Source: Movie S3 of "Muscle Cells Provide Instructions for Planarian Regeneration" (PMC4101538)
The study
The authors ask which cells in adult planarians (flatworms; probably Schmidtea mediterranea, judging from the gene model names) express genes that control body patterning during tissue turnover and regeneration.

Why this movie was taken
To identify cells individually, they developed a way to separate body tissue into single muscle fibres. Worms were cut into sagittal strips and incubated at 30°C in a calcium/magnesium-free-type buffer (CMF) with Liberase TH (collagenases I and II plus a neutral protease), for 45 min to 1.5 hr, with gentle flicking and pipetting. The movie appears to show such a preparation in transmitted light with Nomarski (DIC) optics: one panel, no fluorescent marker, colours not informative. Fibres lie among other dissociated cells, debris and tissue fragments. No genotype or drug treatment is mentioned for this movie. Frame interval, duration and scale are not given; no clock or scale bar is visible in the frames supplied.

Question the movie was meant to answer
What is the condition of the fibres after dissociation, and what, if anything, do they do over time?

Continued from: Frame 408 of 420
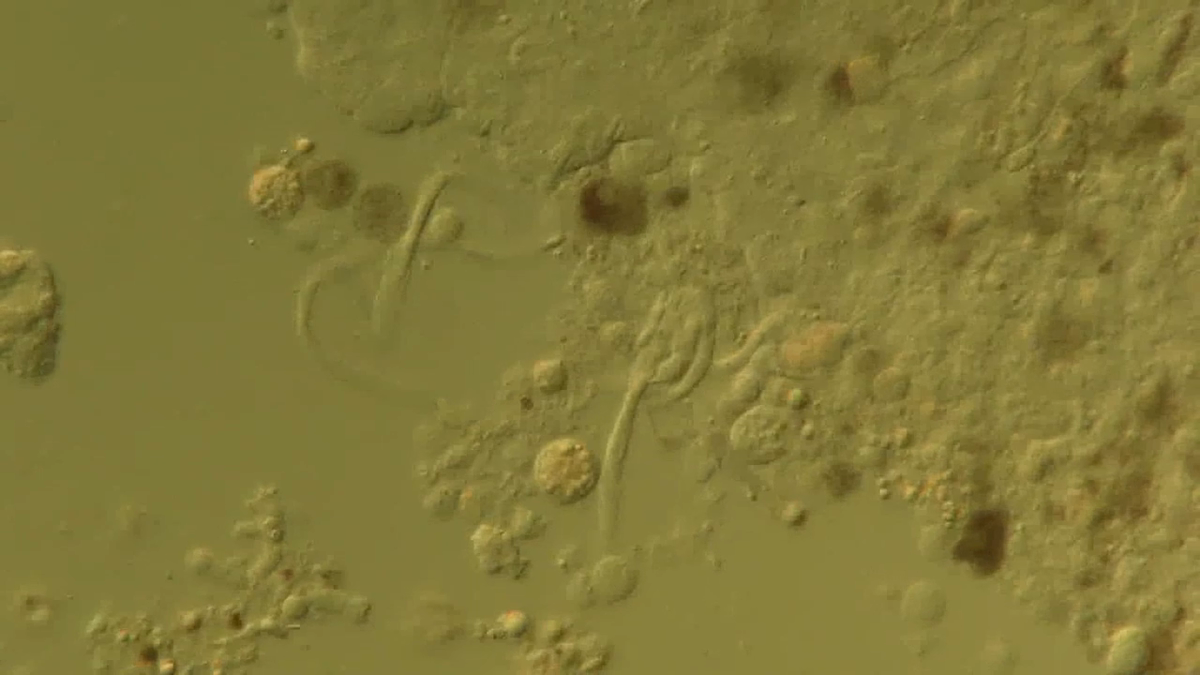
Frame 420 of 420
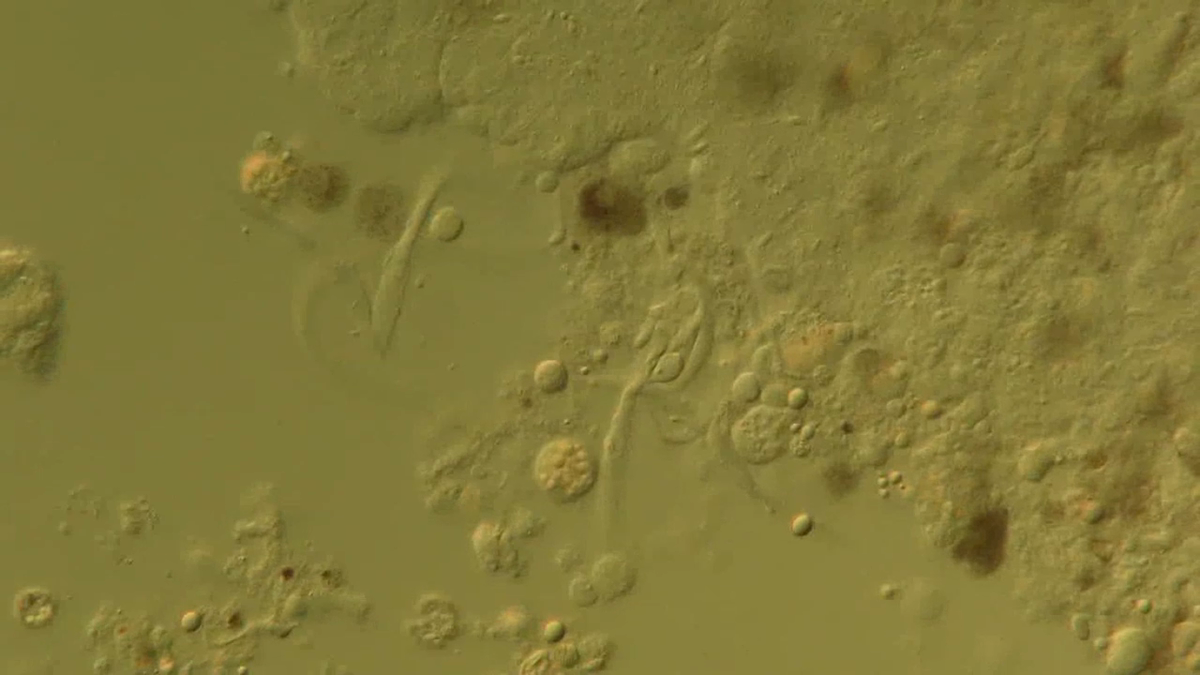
The muscle fibres show no new contraction at the end of the movie, while the attached cells make one more slow bout. The pale granular cell rises slightly around its darker partner, a clockwise turn of about one-twentieth, and the pair backs a little from the stationary dark cell. The small sphere fades with the focus change rather than detaching.

At this depth the crossing fibre tapers to a point, where a thin strand turns back up. That suits the arch I described, or a fine process; its edge is slightly scalloped, perhaps from wrinkled membrane or matrix remnants. The knob now resolves as a smooth, complete sphere beside the shaft, so a separate rounded cell is as likely as a side-set cell body.

Overall, the fibres survived dissociation largely unfragmented, and some stayed contractile. Two shortened and relengthened early, and the hooked one shortened late without a visible return. The others were still throughout, which could reflect rest, low extracellular calcium or lost viability; these frames cannot tell which.

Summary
Enzymes digest the matrix around planarian muscle, so the fibres lose their anchorage and load but can keep their slender form. Several are already partly free at frame 1 and stay smooth and continuous wherever they are in focus.

Three fibres contract, one at a time. The curved fibre shortens by about a third over the first 30 frames and relengthens from about frame 40. A fibre in the tangle shortens from about frame 60, losing about two-thirds of its freely hanging length by frame 95, and slides back out from about frame 103 until it is nearly fully extended by 146–171. In both, the free end can be followed at nearly constant focus. A hooked fibre at the tangle's far edge draws in between about frames 364 and 376 and has not returned by about frame 407. Between contractions the fibres hold their length, except that the curved fibre's bend creeps outward by about one fibre width between frames 119 and 339.

The most persistent motion is not muscular. The attached granular cells and their small companion turn clockwise through a little more than four revolutions, about one per 90–110 frames, fast twice in each turn and slow when lined up with their stationary neighbour.

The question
The movie answers the question. On condition, the fibres come through dissociation long, slender and largely unfragmented, though many remain attached to tissue or tangled (frames 1, 127, 245 and 339). Fibres that fade are mostly leaving focus, as the curved one does by frame 420.

On behaviour, some fibres are still contractile. Shortening with thickening, a shaft mark that moves with the free end, and return to the starting length are hard to explain by tilt or flow. The fibres act separately, so no shared stimulus is evident. This makes viability likely for those cells; the still fibres remain untested. Without a time scale no speed can be given, and no calcium or force was measured.

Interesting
1. Fibres contract without any added stimulus that we know of, in a buffer meant to lack calcium. In dispersed schistosome muscle fibres, removing outside calcium sharply reduces contractions evoked by peptides or depolarisation, but caffeine can still release enough from internal stores [PMC2919380]. Stored calcium, or leakage through membranes stressed by digestion, could act here. Calcium imaging with and without a chelator or a store blocker would separate these.

2. The hooked fibre did not relengthen in the frames left, unlike the other two. It might have been still active, damaged, or without an elastic element to pull it out. A longer fixed-focus recording with a viability dye would decide.

3. The attached cells rotate persistently in one direction, and loose particles above, below and beside them drift clockwise too, more slowly. That favours fluid circulating around the cluster over simple shear, with braking by the neighbour. Cilia on or beneath the cells are a guess. High-speed imaging, tubulin staining and tracer beads would test it.

4. The knob beside the curved fibre is narrow with a neck at that fibre's depth and wide at the crossing fibre's depth, and looks the same each time focus returns to either level. It is therefore probably a stable rounded body, perhaps the side-set cell body, rather than a growing bleb. A nuclear dye would tell.

